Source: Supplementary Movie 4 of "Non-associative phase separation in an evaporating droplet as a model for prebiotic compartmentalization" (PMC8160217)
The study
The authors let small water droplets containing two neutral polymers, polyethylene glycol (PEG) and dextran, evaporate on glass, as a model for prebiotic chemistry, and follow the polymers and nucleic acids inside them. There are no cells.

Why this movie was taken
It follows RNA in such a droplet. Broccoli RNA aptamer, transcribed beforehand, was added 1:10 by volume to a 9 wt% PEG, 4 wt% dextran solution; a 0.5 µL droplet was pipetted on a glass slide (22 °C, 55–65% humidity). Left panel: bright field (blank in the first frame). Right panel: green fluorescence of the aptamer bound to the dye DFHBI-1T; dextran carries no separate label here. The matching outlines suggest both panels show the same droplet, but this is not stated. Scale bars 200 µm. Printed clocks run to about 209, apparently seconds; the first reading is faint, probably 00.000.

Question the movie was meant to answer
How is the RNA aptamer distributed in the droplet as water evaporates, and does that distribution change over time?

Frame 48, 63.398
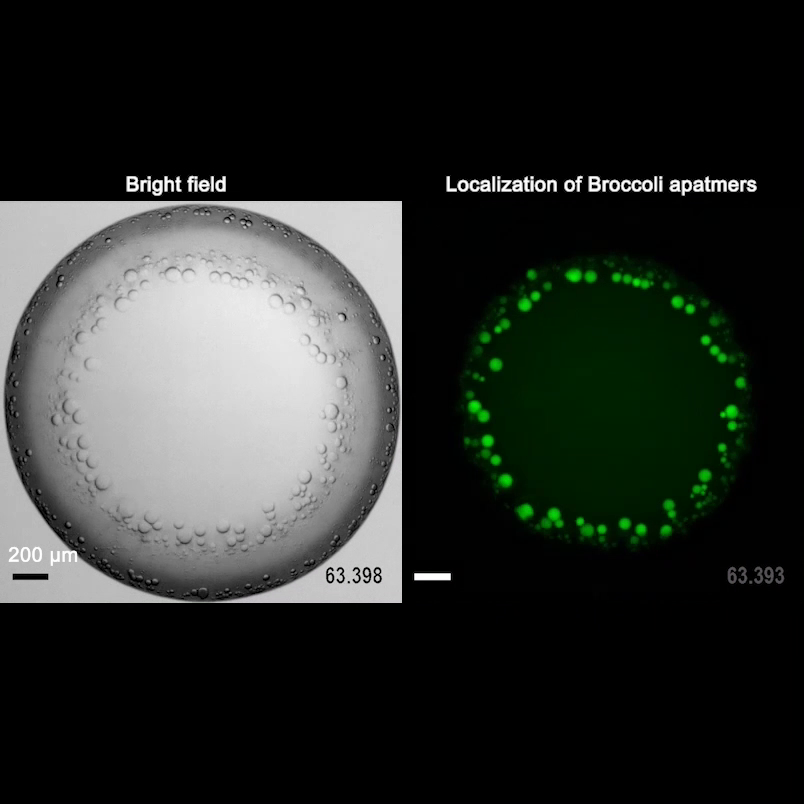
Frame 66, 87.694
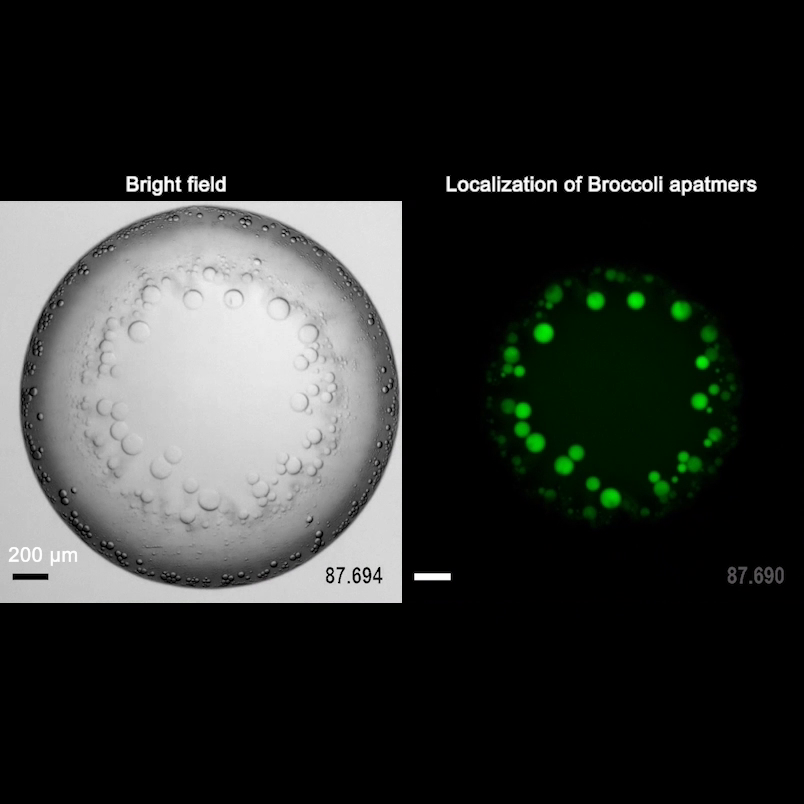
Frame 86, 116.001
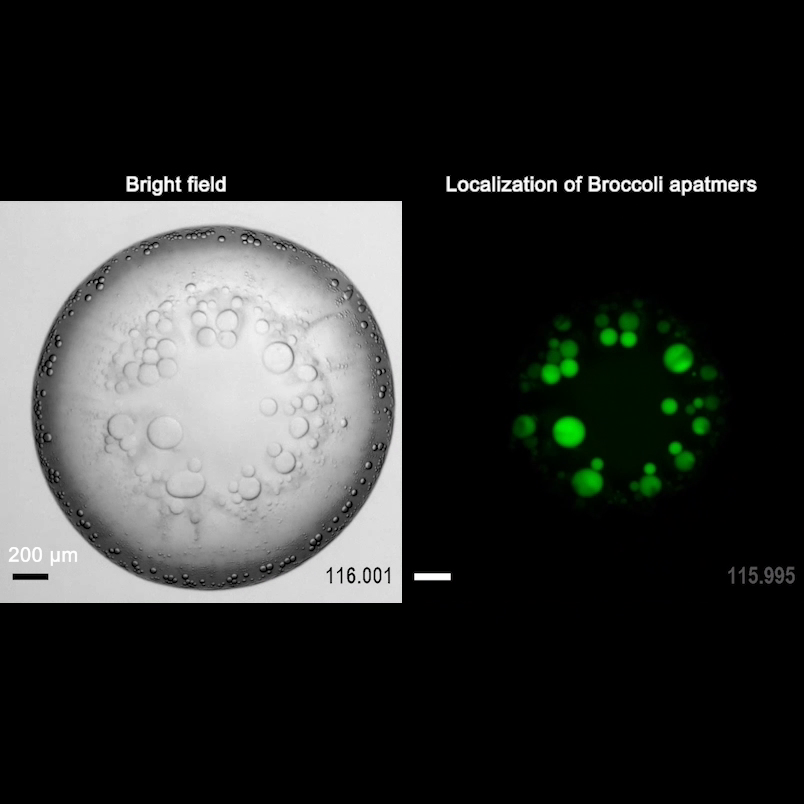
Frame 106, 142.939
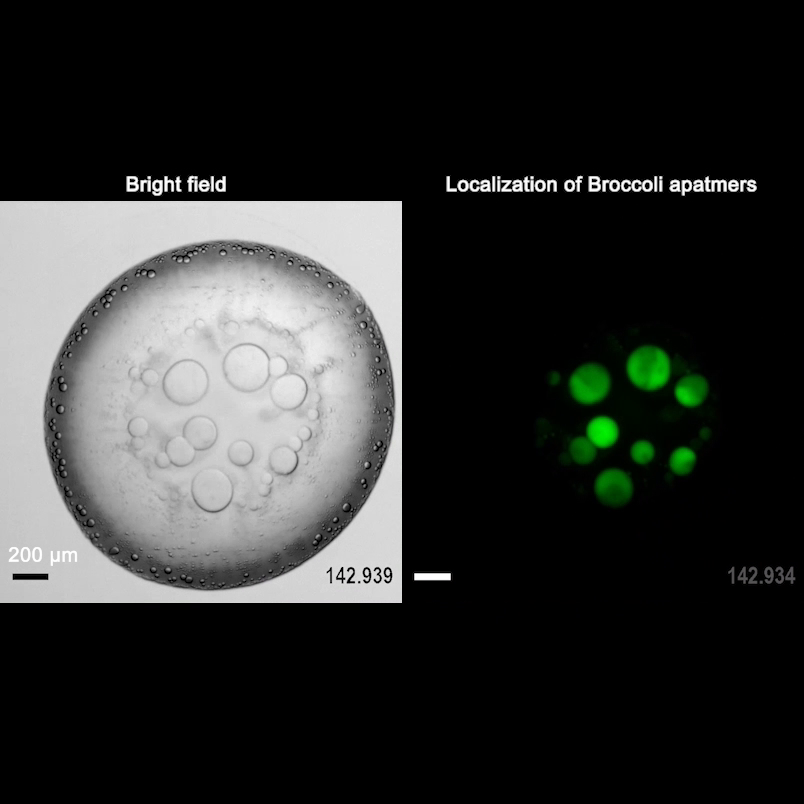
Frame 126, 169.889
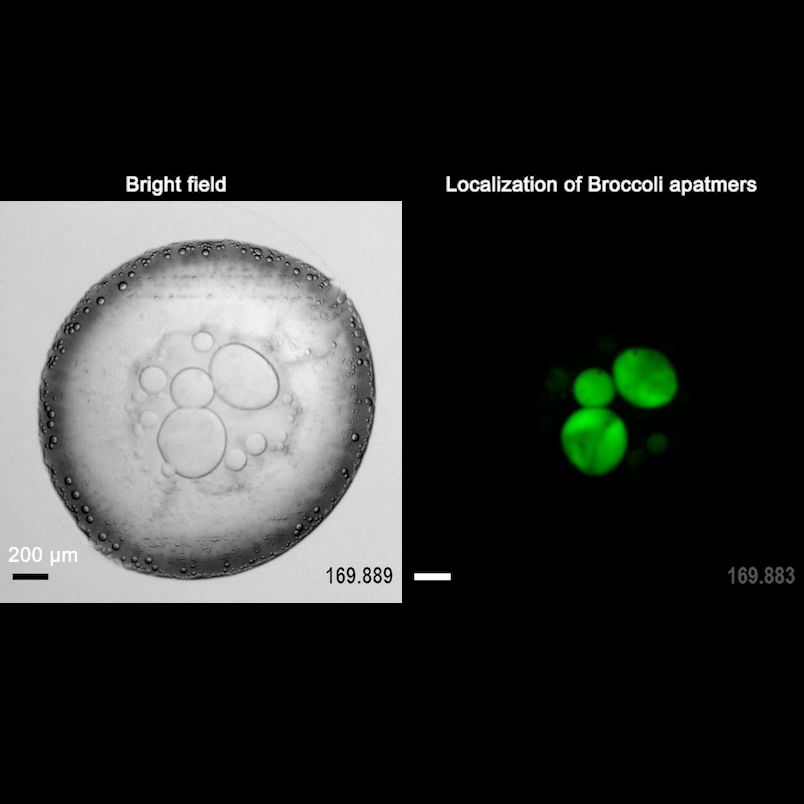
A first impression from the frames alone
Single RNA-dark bodies appear to cross from the rim band toward the RNA droplets. Seen: from about 58 s, one or two isolated round bodies at a time stand in the gap between rim band and inner cluster, at changing places around the drop (for example upper left at 58 s, lower left at 93-107 s, upper left at 113 s, top and bottom at 124 s, left at 131 s, right at 136 s, upper left at 148-154 s). No aptamer signal is evident at these positions. Inference: rim bodies occasionally detach and travel inward, bringing RNA-free, probably dextran-rich liquid to the RNA compartments. The notes assume the dim trailing droplets formed late in depleted liquid. Delivery from the rim is another origin, and would make the rim a reservoir that later dilutes the pool. Individual paths are not followed here, so local birth or outward motion remains possible.

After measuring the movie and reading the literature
Rim droplets break loose and dart inward
In a drying polymer drop, droplets parked at the edge break free one at a time and shoot toward the central ring; in a sister movie most of these carry DNA, so their apparent lack of RNA in this movie does not show that they lack nucleic acid.

What could not be tested comes first: whether the crossing bodies truly lack RNA, and whether they dilute the pool. From frame 60 most of the green panel is exactly zero, and the movie has no dextran label.

The motion itself is firm. The first reader saw lone round bodies in the clear zone between rim and inner droplets and guessed that they travel inward. Unwrapping the drop shows bodies at the rim that cross within one to three frames. Of 48 transient gap bodies, 35 had a new body further in one frame later, none further out and 13 no link; chance gave 2.7 and 0.5. Looking back, 23 had a body nearer the rim and 3 further in. The median step is about 85 µm/s, against about 6 µm/s reported for the phase-separation front.

Movie 3, with labelled dextran and DNA, repeats this. Of 29 bright dextran bodies, 25 had an inward link (chance 6.5) and 4 an outward one, which is below chance. A looser first test there had shown no direction. Three quarters of the 29 carried DNA at over twice control; the rest did not. So the Movie 4 bodies are probably dextran-rich too, by inference. Movie 2 shows similar bodies by eye only.

Release looks size-linked: in Movie 3 all 28 round crossers exceeded the same-frame rim median, though with clumps included only 23 of 29 did. Whether growth causes release, and what force carries the bodies, is untested.

The reader's RNA-free delivery is not established. In Movie 4, 0 of 48 crossers rose above 3 counts, and rim bodies also look dark in Supplementary Fig. 8, apparently another drop. But DNA is present at the rim in Movie 3. Either RNA behaves differently, or its signal is hidden or lost there. Raw data or directly labelled RNA would decide.

Much of this is known. The paper reports inward transport of rim-nucleated droplets and says late rim droplets stop moving and only grow. A reviewer noticed ripening before inward motion. The nearest independent paper describes dextran pulled inward as strings. Three searches found no tracks of such escapes. What remains new is modest: in the two drops measured, pinning leaks, one fast body at a time.

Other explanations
1. Born locally or moving outward: against, 35 inward to 0 outward of 48, and 23 rimward origins to 3. The unlinked 13 of 48 are unresolved. 2% as general explanation.
2. Chance linking or edge drift: against, shuffled 2.7 inward in Movie 4 and 6.5 in Movie 3; neighbouring bodies do not jump. 1%.
3. Air bubbles or debris: for, dark high-contrast look; against, Movie 3 equivalents carry FITC-dextran and mostly DNA. 4%.
4. RNA present but hidden by display cutoff, outer-field optics or loss of dye-RNA signal near the rim: for, zero-clipped panel, DNA in Movie 3 crossers; against, no excess before frame 60 when a little background remains. About 60% for the apparent darkness.
5. True depletion of RNA, but not DNA, from rim bodies: not excluded; rim bodies also look dark in Supplementary Fig. 8, which may share the same display limit. About 40%; only part of this would dilute the pool measurably.

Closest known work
PMC8160217 (source; opened): same rim nucleation, inward transport and pinning, and a reviewer's remark on ripening before moving inward. Left as new: tracks, speed and size of single late escapes, their dextran and DNA content, and that pinning is incomplete in mid-drying. PMC8954583 (opened), nearest independent paper: in dilute drying PEG-dextran drops, dextran collects at the contact line and is pulled inward as strings by a receding PEG phase; differs in 500 k dextran, lower concentration, strings rather than single droplets, and no nucleic acid in the passages read. Abstract openings only, not opened: PMC5428518 (PEG alters particle flow and the coffee ring), PMC6351649 (ouzo oil ring at the contact line), PMC9536018 (Marangoni ring of particles).

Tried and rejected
Could not be run: RNA content below the display cutoff, dilution of ring droplets on fusion, and delivered volume (no raw data; halo-biased sizes; unknown heights). An ellipse edge fit mis-followed the cut-off lower edge and was replaced. A first Movie 3 test using blended frames and weak streaks gave no direction (67 of 99 inward, 72 of 99 outward); one frame per step and strong bodies gave 25 and 4 of 29, then confirmed against shuffled angles. That filter was chosen after the first test failed. Cy5 at the exact FITC position was low (median 2.1; 43% above 3 against 13% at random); moving bodies sit roughly 13 px apart between channels despite near-identical clocks, so Cy5 was then searched along the track, with the same window at random angles as control. The Movie 3 size effect depends on excluding clumps (28 of 28 against 23 of 29).

